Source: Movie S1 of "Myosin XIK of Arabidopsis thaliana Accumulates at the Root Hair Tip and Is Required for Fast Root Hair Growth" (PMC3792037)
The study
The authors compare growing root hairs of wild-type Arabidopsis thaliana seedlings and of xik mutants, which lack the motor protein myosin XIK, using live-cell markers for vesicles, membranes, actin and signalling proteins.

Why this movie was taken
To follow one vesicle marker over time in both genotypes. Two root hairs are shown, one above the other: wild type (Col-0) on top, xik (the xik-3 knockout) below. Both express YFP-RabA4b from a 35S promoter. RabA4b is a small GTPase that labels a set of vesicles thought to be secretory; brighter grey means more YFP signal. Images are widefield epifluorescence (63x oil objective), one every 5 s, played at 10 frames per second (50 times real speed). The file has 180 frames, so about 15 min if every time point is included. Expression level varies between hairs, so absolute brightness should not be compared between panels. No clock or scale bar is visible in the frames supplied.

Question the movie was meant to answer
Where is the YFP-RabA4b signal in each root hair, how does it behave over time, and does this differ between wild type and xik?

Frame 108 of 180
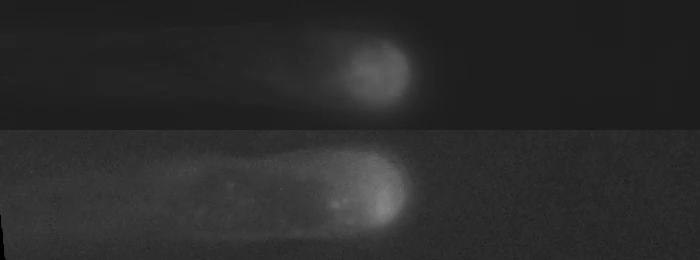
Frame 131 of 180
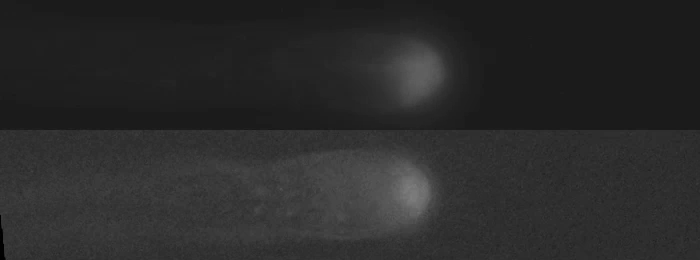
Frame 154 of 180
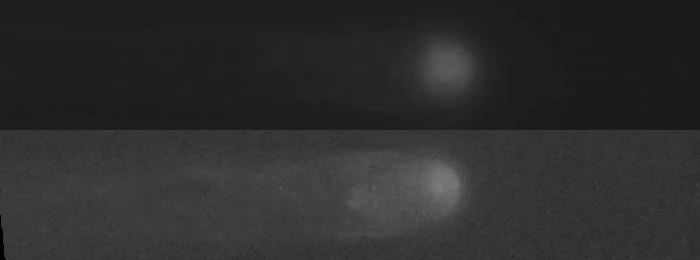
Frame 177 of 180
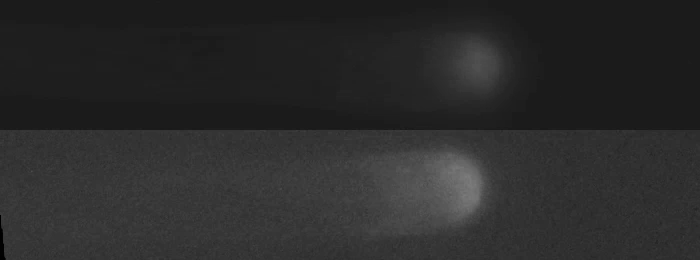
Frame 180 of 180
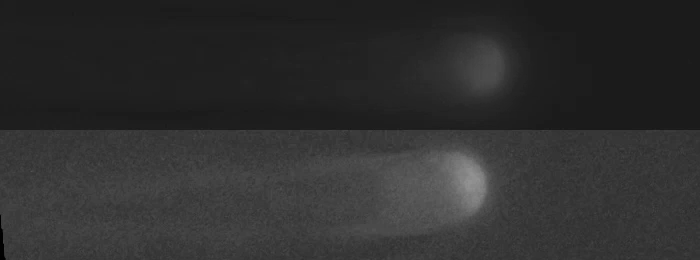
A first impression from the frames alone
Tip growth is buffered against loss of the RabA4b focus, and its slow phase does not match cap brightness. Both domes keep advancing through most xik losses. The main lag, about 9.7-11 min, begins after losses but is deepest while the cap is compact and bright; growth then recovers, and slows again from about 13.7 min. The summary found no reliable correlation at delays up to 1 min. Inference: docked vesicles, vesicles in the haze or cargo not marked by RabA4b may sustain fusion, so repeated losses might deplete a reserve with a delay. A bright cap could also mean vesicles waiting unfused when secretion is low.

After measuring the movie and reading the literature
One mutant root hair slows, keeps its cap
In one mutant root hair, growth dropped to about half speed for roughly a minute and a half and then recovered while the cap of labelled vesicles dimmed but did not disappear; why it slowed is untested, and the source paper already says that short-term growth and this vesicle signal are uncorrelated.

What is missing comes first. There is one xik hair with this marker, and nothing in the movie reports vesicle fusion. Why growth slows, and what sustains it through cap losses, is therefore untested.

The slow phase is visible in 1 of 1 xik hair and in 0 of 1 wild-type hair. The xik tip moves at about 1.55 px per frame before frame 116, 0.7 during 117-135, and 1.55 again at 146-162; it slows once more from 163 to the end. A backward slide of about 15 px could fake this. Registration of the older wall shows no consistent slide and recovers an added 12 px shift to within a few px, but an earlier, cruder contour test disagreed between the two walls. Drift is unlikely rather than excluded.

The cap description is half right. At the minimum, frames 123-125, the cap is compact and moderately bright; it then dims while growth is still slow, and across the slow phase it is on the dim side. That argues against vesicles waiting unfused. Depletion is not settled: the tip advances through 7 of 7 cap dips, and afterwards is slower in 5 and faster in 2.

The claim of no correlation within a minute is less secure than stated. With most trackers the cap leads speed by 4-5 frames in wild type and 8-10 in xik. Swapping caps between hairs removes this, and a simplified constant-speed simulation does not create it. Against it, significance depends on tracker and detrending, cap/haze shows no relation in wild type, the xik +4 effect is absent in the first half, an absolute threshold reverses the lag, and 1 of 1 other RabA4b hair is not significant. It is a lead from two cells.

The best account is an ordinary fluctuation. The paper's one plotted xik trace varies about two-fold within an hour, and the text reports growth oscillations in both genotypes. Three complemented hairs in Movie S3 do not drop as far, so the depth may be unusual. The Discussion already says no short-time correlation was detected and suggests endogenous vesicles suffice: the buffering idea is in print. Related work finds coupling: RabA1d in root hairs over longer times, secretion before growth in lily pollen tubes.

What remains new is small: one described slow phase and a weak lag. The cheap test is to reanalyse the authors' RabA4b hairs (Fig. 2C legend: 15 Col-0, 13 xik) with a brightness-insensitive tracker.

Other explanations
1. Weak short-delay coupling, cap leading growth by 20-45 s (about 0.25). FOR: same sign in 2 of 2 hairs here; absent when caps are swapped; not made by the simulated tracker bias. AGAINST: depends on tracker and detrending; fails with cap/haze in WT; xik +4 absent in the first half; S6 not significant.
2. Stage drift, tilt or tracker artefact contributes to the main lag (about 0.08). FOR: lower-wall contour shifts back by more than 20 px in the first test; walls disagree before 106 and after 157. AGAINST: the controlled registration shows no consistent 15 px slide; upper wall moves little; several trackers agree and edge width is steady.
3. Delayed depletion of a reserve (about 0.05). FOR: 5 of 7 dips followed by lower speed, 3 strongly. AGAINST: 2 of 7 followed by faster growth, and the deep dips at 31 and 55 by little change.
4. Vesicles pile up because fusion is slow (about 0.02). FOR: compact, moderately bright cap at 123-125. AGAINST: the cap then dims within the slow phase; fusion is not measured.

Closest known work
Nearest: PMC3792037 (source, opened): same movie, same statement of no short-time correlation and vesicle sufficiency. Left as new: only the description of this hair's slow phase and a weak, unreplicated cap-leads-growth lag. The pollen RabA4d 10 s lead is cited through it; the original was not found.
PMC4180857 (opened): GFP-RabA1d tip signal oscillates in phase with root-hair growth (R2 0.72 in chosen periods), lower in pauses. Same: RabA marker, 35S promoter, root hairs. Differs: another Rab, far longer times, no xik, positive coupling.
PMC5371762 (opened): secretion anticipates growth by about 100 degrees in lily pollen tubes and returns before growth after KCN. Differs: species, wall dye, periodic growth.
PMC8364238 (opened): SPI-YPet tip signal correlates with rapid root-hair growth. Differs: another protein, no lag test.
PMC7504304 (title and abstract opening only): K+ oscillation leads root-hair growth oscillation.
PMC490048 (RabA4b root-hair paper): could not be opened.

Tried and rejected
Stage drift as the whole cause (first contour matching inconsistent; controlled registration): unlikely, not excluded. Defocus or tilt. Absolute-threshold tip tracking, which creates a false lead of growth over cap. Tracker bias as source of the +4 lead (simplified simulation). Dip-by-dip depletion: 5 of 7 slower, 2 of 7 faster. Cap/haze instead of cap: no WT relation. S6: first run included frames where the tip left the field; rerun on 106 frames not significant. The S6 one-second interval in the caption was not relied on.

